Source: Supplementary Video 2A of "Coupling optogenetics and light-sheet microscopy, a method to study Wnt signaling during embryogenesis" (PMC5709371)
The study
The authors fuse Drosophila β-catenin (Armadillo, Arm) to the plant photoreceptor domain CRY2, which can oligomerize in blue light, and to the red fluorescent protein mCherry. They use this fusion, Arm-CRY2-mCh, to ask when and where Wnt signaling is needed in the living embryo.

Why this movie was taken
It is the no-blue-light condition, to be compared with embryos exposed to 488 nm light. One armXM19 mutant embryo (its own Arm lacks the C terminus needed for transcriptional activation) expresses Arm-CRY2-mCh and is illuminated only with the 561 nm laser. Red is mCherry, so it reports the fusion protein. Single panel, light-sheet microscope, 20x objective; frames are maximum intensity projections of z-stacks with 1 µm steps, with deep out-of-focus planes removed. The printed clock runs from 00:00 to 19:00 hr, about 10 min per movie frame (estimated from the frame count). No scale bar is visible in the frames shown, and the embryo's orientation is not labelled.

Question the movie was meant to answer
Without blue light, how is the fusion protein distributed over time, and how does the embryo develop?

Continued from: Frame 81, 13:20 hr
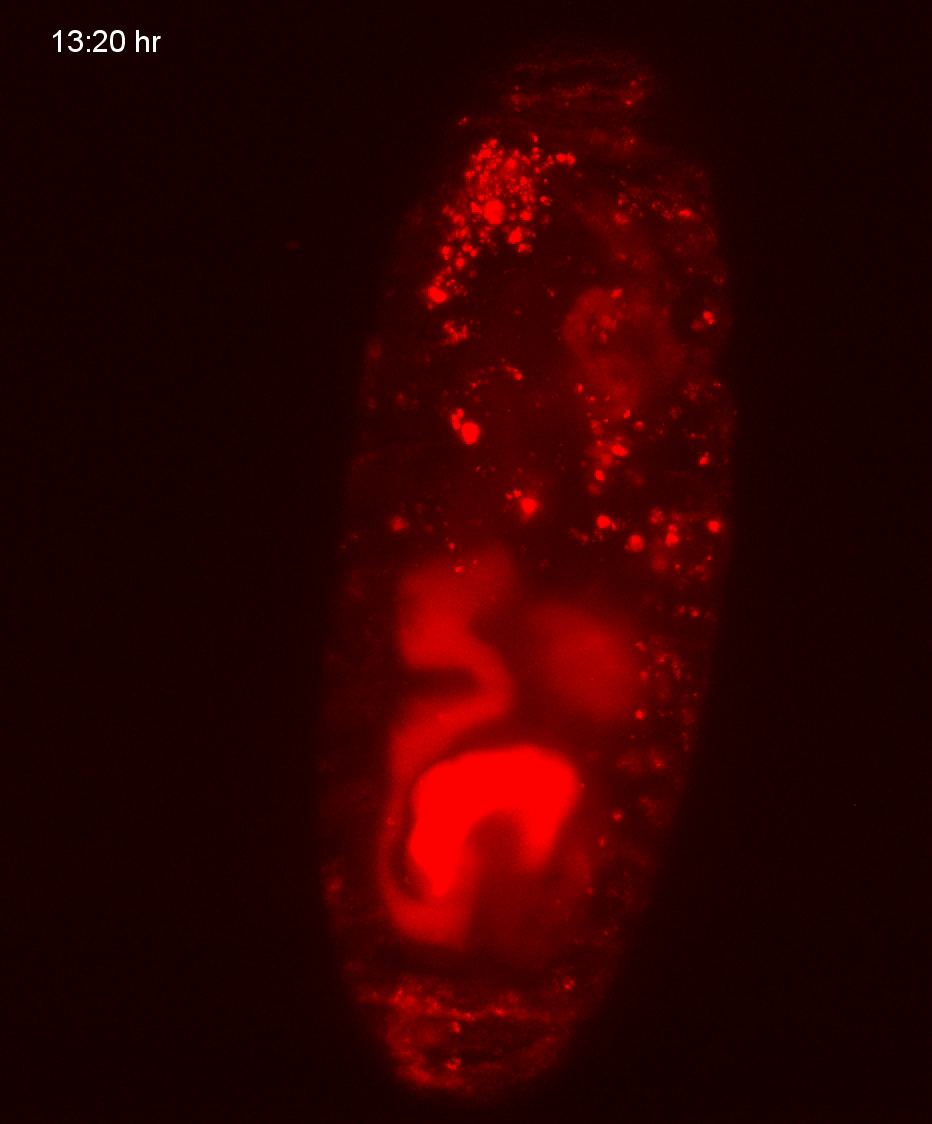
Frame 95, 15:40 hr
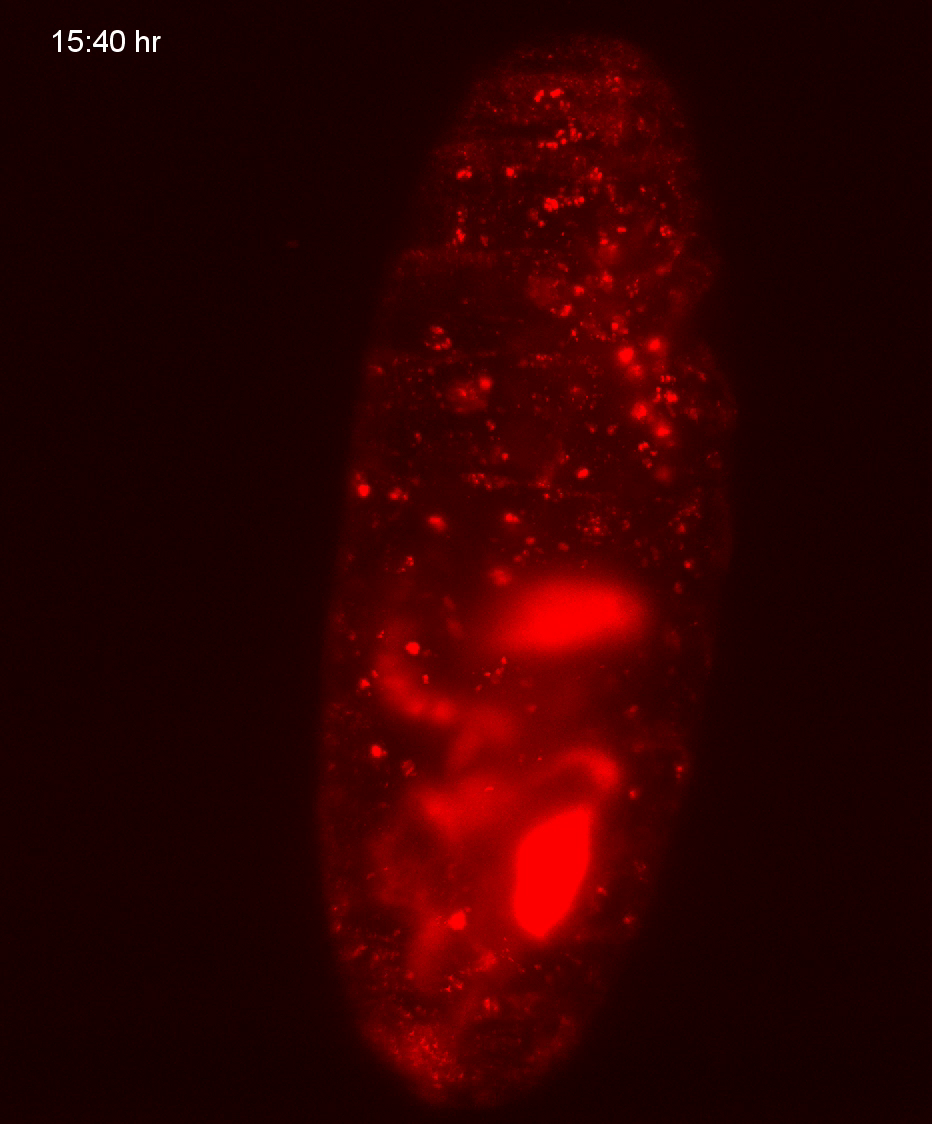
The embryo is now rolling inside its shell, so its muscles are working strongly and the earlier stillness was a quiet bout, not the failing movement I considered at 13:20. Puncta along both flanks smear lengthwise at 13:40, and by 14:10 the gut has a new layout. A pale lengthwise band, probably a tracheal trunk, lies near one flank at 13:50, runs near the middle from 14:10 to 14:50, and by 15:10–15:20 two such bands flank the midline, as the paired dorsal trunks would. The animal has therefore probably turned from a ventral toward a dorsal view. The gut agrees: a bright oval chamber stays beside one flank through 14:30, is lost by 14:40, and a similar one lies beside the other flank at 15:40. Gut peristalsis probably adds to this, since a narrow tube looks beaded at 14:10 and 15:40.

The body wall notches and forms transverse folds toward the head, as a segmented, contracting larva would. This fits adequate Wnt signaling by the fusion, but cuticle pattern is not resolved. The globule cluster gives way to scattered puncta, perhaps cells carried by body fluid, or simply a different side in view. Arm-CRY2-mCh shows no clear new pattern.

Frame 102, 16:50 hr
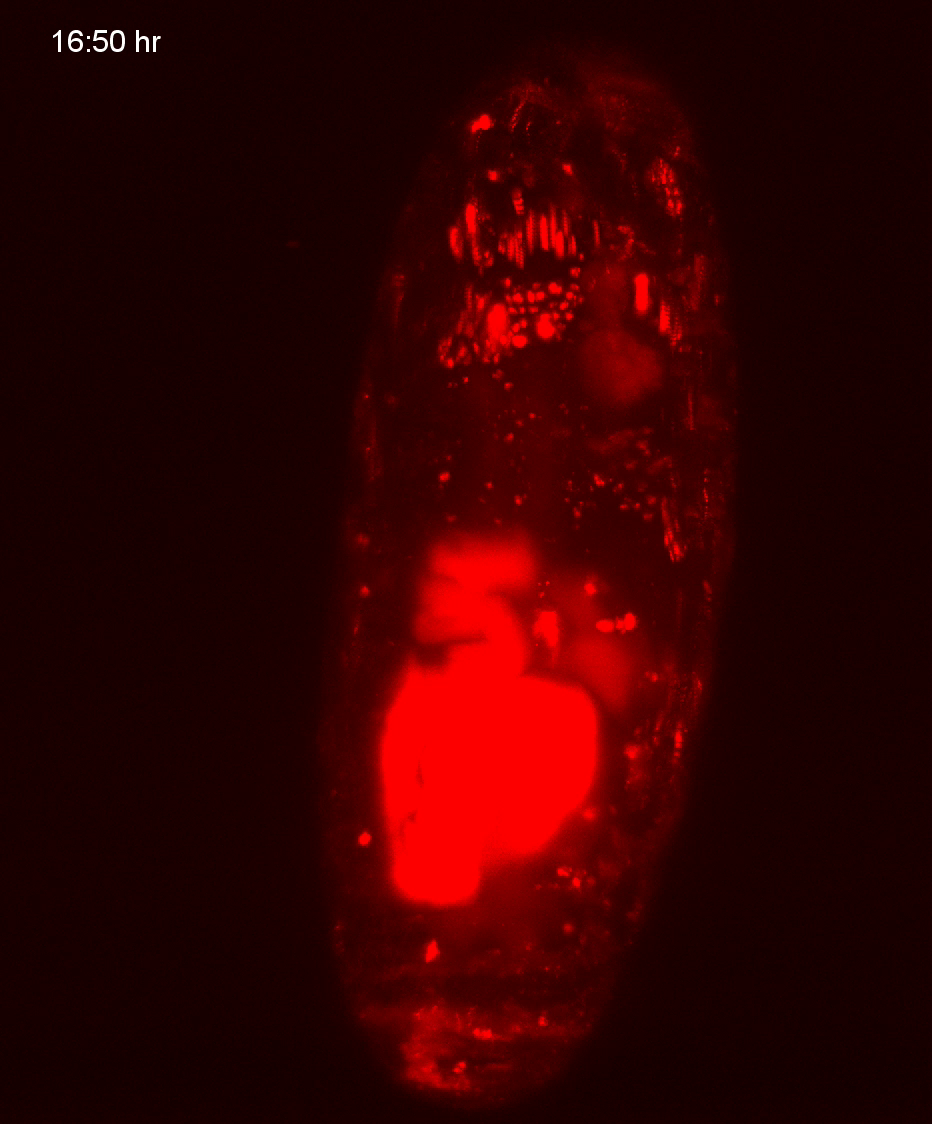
The embryo stays quiet until 16:20, then begins strong whole-body movement, probably rolling inside its shell as body-wall muscles contract. Up to 16:20 both gut chambers hold their places, while the beaded tube fades by 15:50. The chambers dim at 16:30, as a pale lengthwise band, possibly a tracheal trunk or muscle, appears along one flank. Streaks spread through the body at 16:40, and by 16:50 puncta repeat in rows as the animal moves during the z-stack.

The midgut then appears as one huge, bright, lobed mass, with signal at the top of the display range. Ten minutes is too short for new Arm-CRY2-mCh synthesis to explain this; rolling has more likely brought the already bright gut back toward the detection side, as it lay at 13:20, and projection of successive positions exaggerates its size. Peristaltic pooling may contribute.

The quiet-then-active rhythm suggests working neuromuscular control. In wild type, nerve-driven bursts begin about four hours before hatching and the first complete waves about three [PMC3631234], so this animal may be nearing hatching. It remains in its shell, and the repeated puncta are not new CRY2 clusters.

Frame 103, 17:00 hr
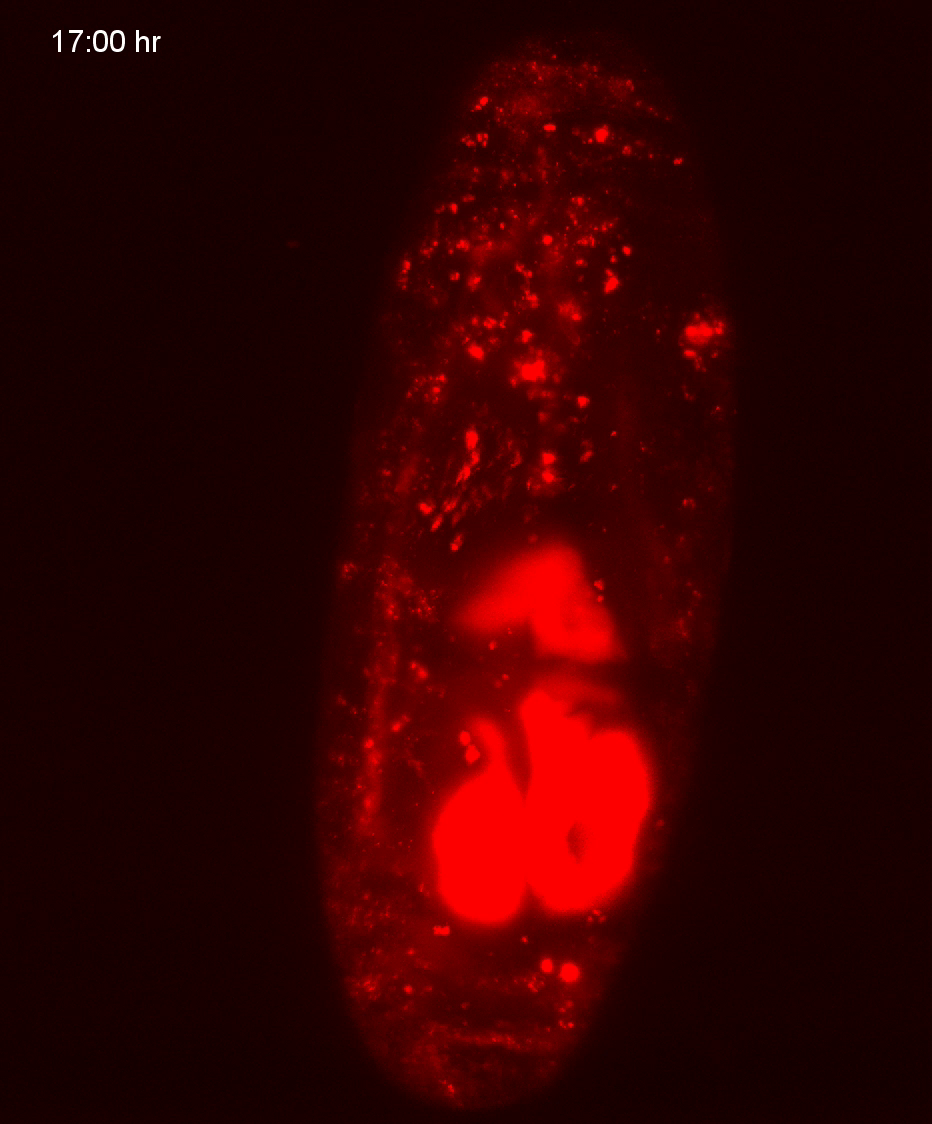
The animal has nearly stopped moving, at least while this stack was taken, and its gut can be read again as a folded tube. The single lobed mass resolves into two swollen limbs side by side: one narrows into a hooked neck, and the other curls around a small dark gap, as a coiled midgut would. Most puncta are compact again instead of repeated in rows, with only a small group in mid-trunk still drawn out, so muscle activity is probably brief or local here.

The gut stays very bright in this quieter view, so motion exaggerated its merged shape at 16:50 but does not explain its brightness. Gut contents now facing the detection side remain the likeliest source, though this movie cannot say whether they glow with yolk, shed fusion or something else. The gut has shifted toward the opposite flank, and different puncta and a lengthwise speckled band have come into view, which supports rolling inside the shell. A dimmer wedge lying apart is probably another gut fold, though residual movement could have cut its edges.

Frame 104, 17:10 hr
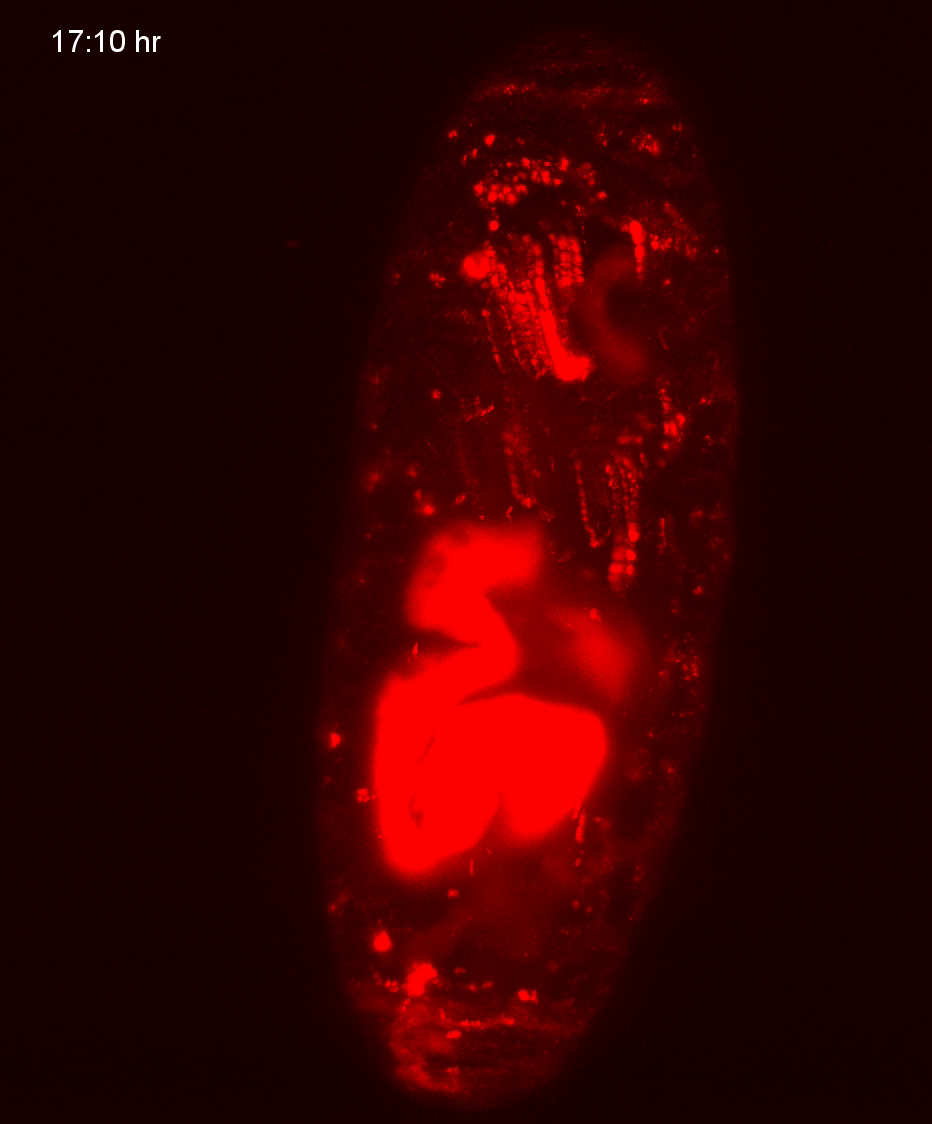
The animal is moving strongly again, so the stillness at 17:00 was only a brief pause between contractions. In the half away from the gut mass, probably the head half, puncta repeat as parallel beaded rows, some spanning about a tenth of the body length and ending in matching hooks. Neighbouring puncta tracing the same path means whole tissue slid lengthwise and then turned while the stack was acquired, as body-wall muscle would drive; macrophages migrating individually would not move in step. In wild type, late embryos make peristaltic waves before hatching, but one projection cannot show whether this is a wave.

The gut has shifted back toward the other flank and refolded. A thick zigzag limb now joins the main mass to a chamber ahead of it, in the same place and shape as the S-bend that lay still at 13:20, so it is probably the same limb and the animal has rolled back to its earlier ventral posture. Rolling, muscle compression and peristalsis probably all contribute. The gut stays at the top of the display range, so small changes in its brightness cannot be judged.

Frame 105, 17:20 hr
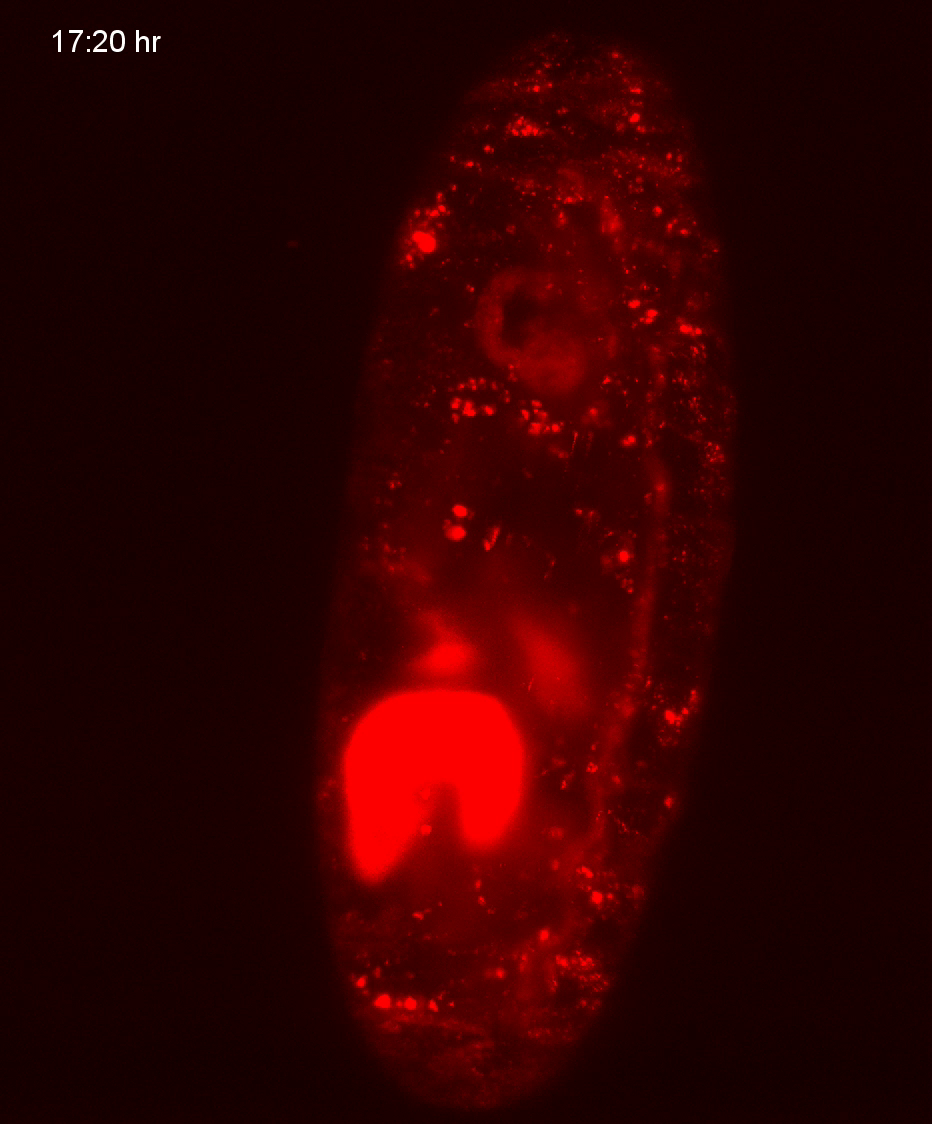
The animal has paused again between bouts of contraction, so its organs hold still long enough to be read. The puncta that made beaded rows at 17:10 are compact spots throughout most of the body, with only a few short doublets and streaks in mid-trunk, so residual movement is small.

The midgut now appears as one smooth horseshoe with two unequal limbs. The zigzag limb and chamber ahead of it are reduced to faint wedges, probably because those folds now lie deeper or peristalsis has emptied them. The zigzag itself was probably real rather than one moving limb captured at successive positions, because the same S-bend lay still from 12:50 to 13:20.

A long, gently bending band now runs along the flank opposite the gut, probably a tracheal trunk. A dim curl around a dark centre appears in the head half, where the putative salivary gland had rounded up by 13:20, so it may be the same organ, though the proventriculus is possible. Horseshoe and curl together restore the layout seen at 13:30 before the animal first rolled, which fits a return to that posture rather than new Arm-CRY2-mCh expression within ten minutes.

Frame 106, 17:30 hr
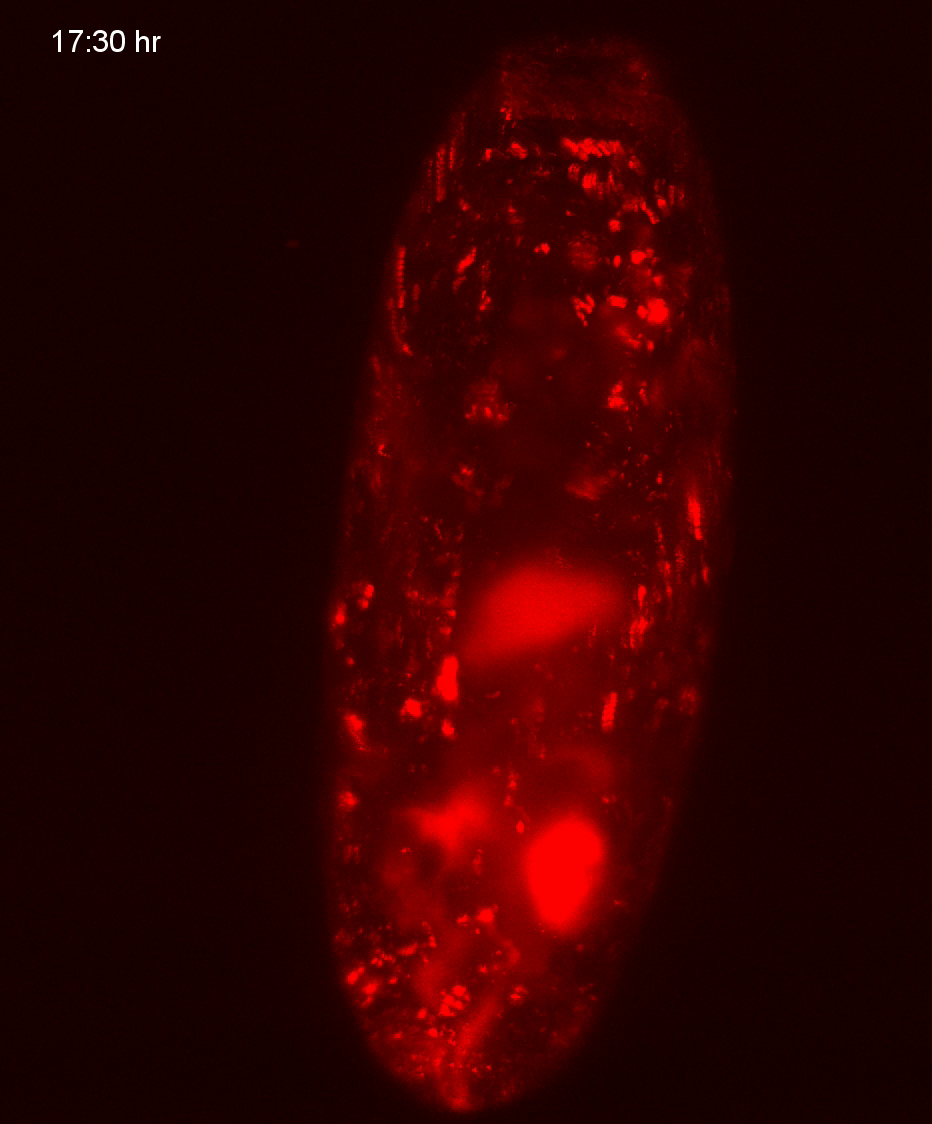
The animal has begun another bout of movement and has probably rolled again, carrying its bright gut mass out of the view it had at 17:20. Puncta stretch into lengthwise beaded streaks along both flanks and in the probable head half, but stay more compact near the opposite pole, so body-wall contraction was uneven while the stack was taken. The probable head end now looks blunt, with bright puncta set back from the tip, perhaps because the head has retracted inside the shell.

The midgut horseshoe is replaced by an oval chamber nearer the opposite flank, a dimmer branched piece and a broad wedge in mid-trunk. Rolling probably exposes different folds, while peristalsis may redistribute their contents. Much of the gut dims within ten minutes, again favouring position or lumenal contents over turnover of Arm-CRY2-mCh.

The long flank band is lost, and pale bands reach the probable posterior tip, possibly tracheal trunks or hindgut. The animal has not hatched.

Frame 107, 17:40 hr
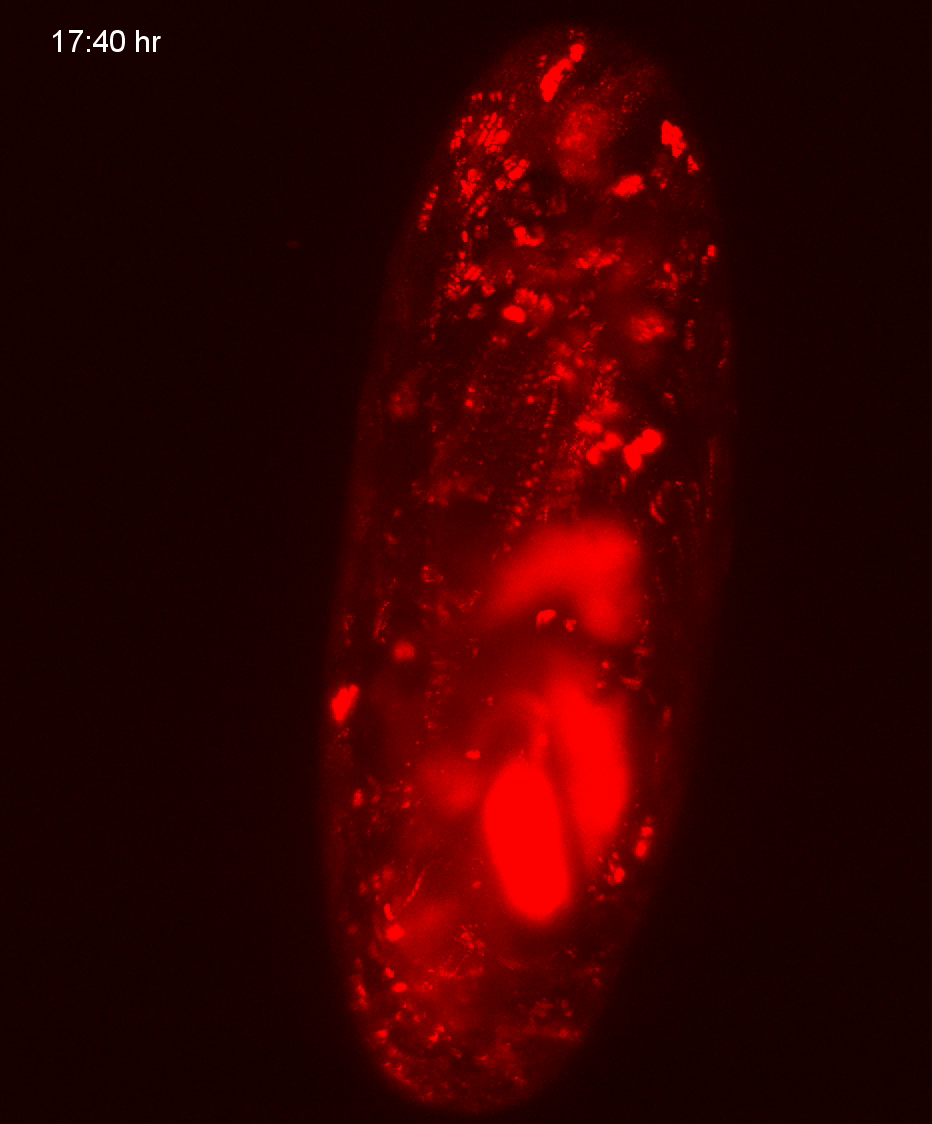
The animal is still moving inside its shell. It has pushed its probable head end forward again and rolled or refolded its gut back into view. Bright puncta now reach the rounded tip that looked blunt and nearly empty at 17:30, which supports a reversible head retraction driven by body-wall muscle. In that half the puncta form tight clusters of repeats, and oblique beaded rows run through mid-trunk. Spots near the opposite pole are more compact, so movement is again uneven along the body.

The midgut shows a bright oval chamber beside a second swollen limb, with a hooked fold ahead of them. A faint, thin arch curves toward the top of the oval, perhaps a narrow gut segment joining it. Brightness lost at 17:30 has returned within ten minutes, so that dimming was not lasting loss of signal. Changed position, probably with some peristaltic refilling, explains it better than Arm-CRY2-mCh turnover. The pale bands at the probable posterior tip are gone, as rolling would predict.

